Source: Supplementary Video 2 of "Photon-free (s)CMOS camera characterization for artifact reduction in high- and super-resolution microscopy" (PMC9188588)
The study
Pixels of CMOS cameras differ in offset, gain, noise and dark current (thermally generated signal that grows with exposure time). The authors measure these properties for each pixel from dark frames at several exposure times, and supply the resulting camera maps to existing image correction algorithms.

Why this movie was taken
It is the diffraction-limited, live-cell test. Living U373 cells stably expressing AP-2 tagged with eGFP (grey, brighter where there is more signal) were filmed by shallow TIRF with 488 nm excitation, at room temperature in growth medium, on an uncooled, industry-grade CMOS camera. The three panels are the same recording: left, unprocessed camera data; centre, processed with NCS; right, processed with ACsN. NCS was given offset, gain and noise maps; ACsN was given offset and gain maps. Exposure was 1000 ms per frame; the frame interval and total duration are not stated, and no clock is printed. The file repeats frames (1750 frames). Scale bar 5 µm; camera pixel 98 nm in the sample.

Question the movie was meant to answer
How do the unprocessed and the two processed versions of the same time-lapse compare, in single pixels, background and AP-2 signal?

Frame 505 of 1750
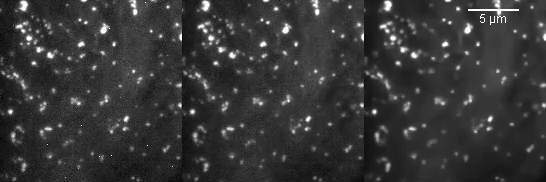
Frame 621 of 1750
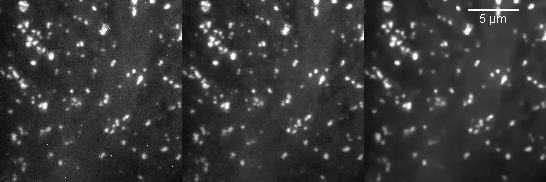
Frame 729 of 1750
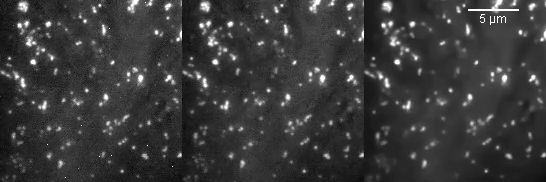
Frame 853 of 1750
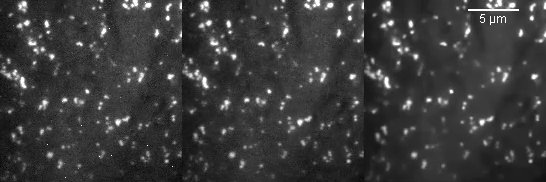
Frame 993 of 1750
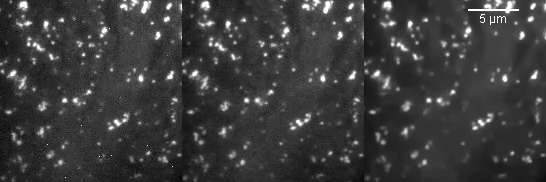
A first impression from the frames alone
A second isolated membrane patch appears to load AP-2 several times. Seen: a compact spot is intense around frames 450-550 and weak around 600-700. A signal at nearly the same place is strong again around 949, 1049 and 1199-1253, then broad and dim by 1299-1361. The notes follow its first loading and decline, but not the later returns. Early on it is compact and round; later it is often broader or elongated. Inference: it may be a small hotspot that recruits new pits, gradually holding more than one coat. It is isolated, so it is easier to test than the crowded hotspot right of centre.

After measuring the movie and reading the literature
One AP-2 spot repeatedly brightens at one place
In one cell, one small spot of the endocytic adaptor AP-2 lasted essentially the whole recording, faded once to about a fifth of its brightness and brightened several times, as expected of a known clathrin hotspot or plaque.

What cannot be tested comes first. The recording has one colour, so no fall in brightness can be called a vesicle leaving or a coat coming off. Everything below concerns one site in one cell.

The spot is real and brightens as the first reader described. It sits near the left edge, and raw and processed panels agree. It peaks around frames 508, 925, 1063 and 1222, and also at 358 and 1522, with its deepest trough at 673. It was bright in frame 1, so the peak near 500 is not its first loading.

It almost clears once. Compared with empty patches at 60 times, it is brighter than all of them at 58; at frame 712 it is not clearly so. A weak spot is still visible around 676-700. Between the later peaks it stays above half their brightness, so by the reader's own test those returns are not cleanly separate loadings. Drift, focus, bleaching and saturation do not explain it.

The idea that it gradually gains coats does not hold. Two spots were needed in 14 of 15 early samples, 1 of 24 in the middle, and 47 of 50 after frame 840: broad, then compact, then broad. Its two fastest falls are partial, and the second exposes three neighbouring spots. So it can hold several AP-2 structures at once.

Chance is unlikely. A comparably bright spot falls within 2 pixels of a random point about 1% of the time, and four repeats together are negligible even after searching the whole field. Always-occupied positions are also far commoner than in time-shuffled fields.

The source paper does not discuss AP-2 behaviour. Fig. 3q follows one bad pixel, and by eye the movie shows its landmarks at the same frame numbers. File frames are then probably camera frames of at least one second, giving at least 2-7 minutes between main peaks. This conflicts with the stated 438 distinct frames, and two-frame repeats were untestable.

The behaviour is known. Saffarian et al. report plaques in U373 cells with labelled AP-2, and hotspots where consecutive pits form less than 500 nm apart, each starting before the last has gone. Plaques are also described as hubs for pit formation. In this cell 22 of 83 sampled sites persist throughout.

Verdict: a real but ordinary hotspot or fluctuating plaque; these two cannot be separated here, and nothing new in kind remains.

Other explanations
1. One continuously fluctuating plaque without separate pits (about half of the 85% class). For: troughs from 925 to 1522 stay at 56-70%; shape changes while broad. Against: compact at 400-840; fast partial falls exposing separate spots.
2. Unrelated pits landing there by chance (5%). For: off-centre satellites and shifting centroid; near-break at 673-712. Against: chance test above; 6.6% of positions in the field are always on, against 0 (174-frame blocks) or 0.02%, maximum 0.26% (435-frame blocks), when time blocks are shifted randomly. The null ignores uneven pit density.
3. Vertical membrane motion changing TIRF brightness (8%). For: local background dips near 673. Against: regional background falls only about 10% and neighbours do not follow; motion alone would not make new resolvable spots.
4. Focus, drift, bleaching, saturation or denoising (2%). Against; seen in raw.

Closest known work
PMC2731173 (opened), Saffarian et al. 2009, nearest. Same: U373 astrocytes with sigma2-EGFP AP-2; adherent-surface plaques; hotspots with consecutive pits less than 500 nm apart that overlap in time; fluctuating, shape-changing plaques. Different: its hotspot traces and auxilin bursts are from Swiss 3T3 clathrin; here room temperature, one colour. Left as new: nothing in kind, only one more example.
PMC5511353 (opened), Leyton-Puig et al. 2017. Same idea: plaques are hubs where pits form and pinch off. Different: super-resolution and actin/dynamin perturbation.
PMC9576739 (abstract only): actin at edges of flat lattices; mechanism only.

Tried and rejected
Drift, focus, bleaching, saturation, processing: rejected. Four-frame repeats: not found. Chance coincidence: rejected by two randomizations. A site unlike all others: rejected, 22 of 83 persist, though its 6 prominent peaks are the most of any sampled site (others at most 5). Steady progression from one coat to several: rejected. My earlier statement that it never reaches background was too strong: 58 of 60, not 60 of 60. Two-spot fits are unreliable when the second spot is weak or under about 2 px away, so coats are not counted. Only 10 transient spots for brightness reference.

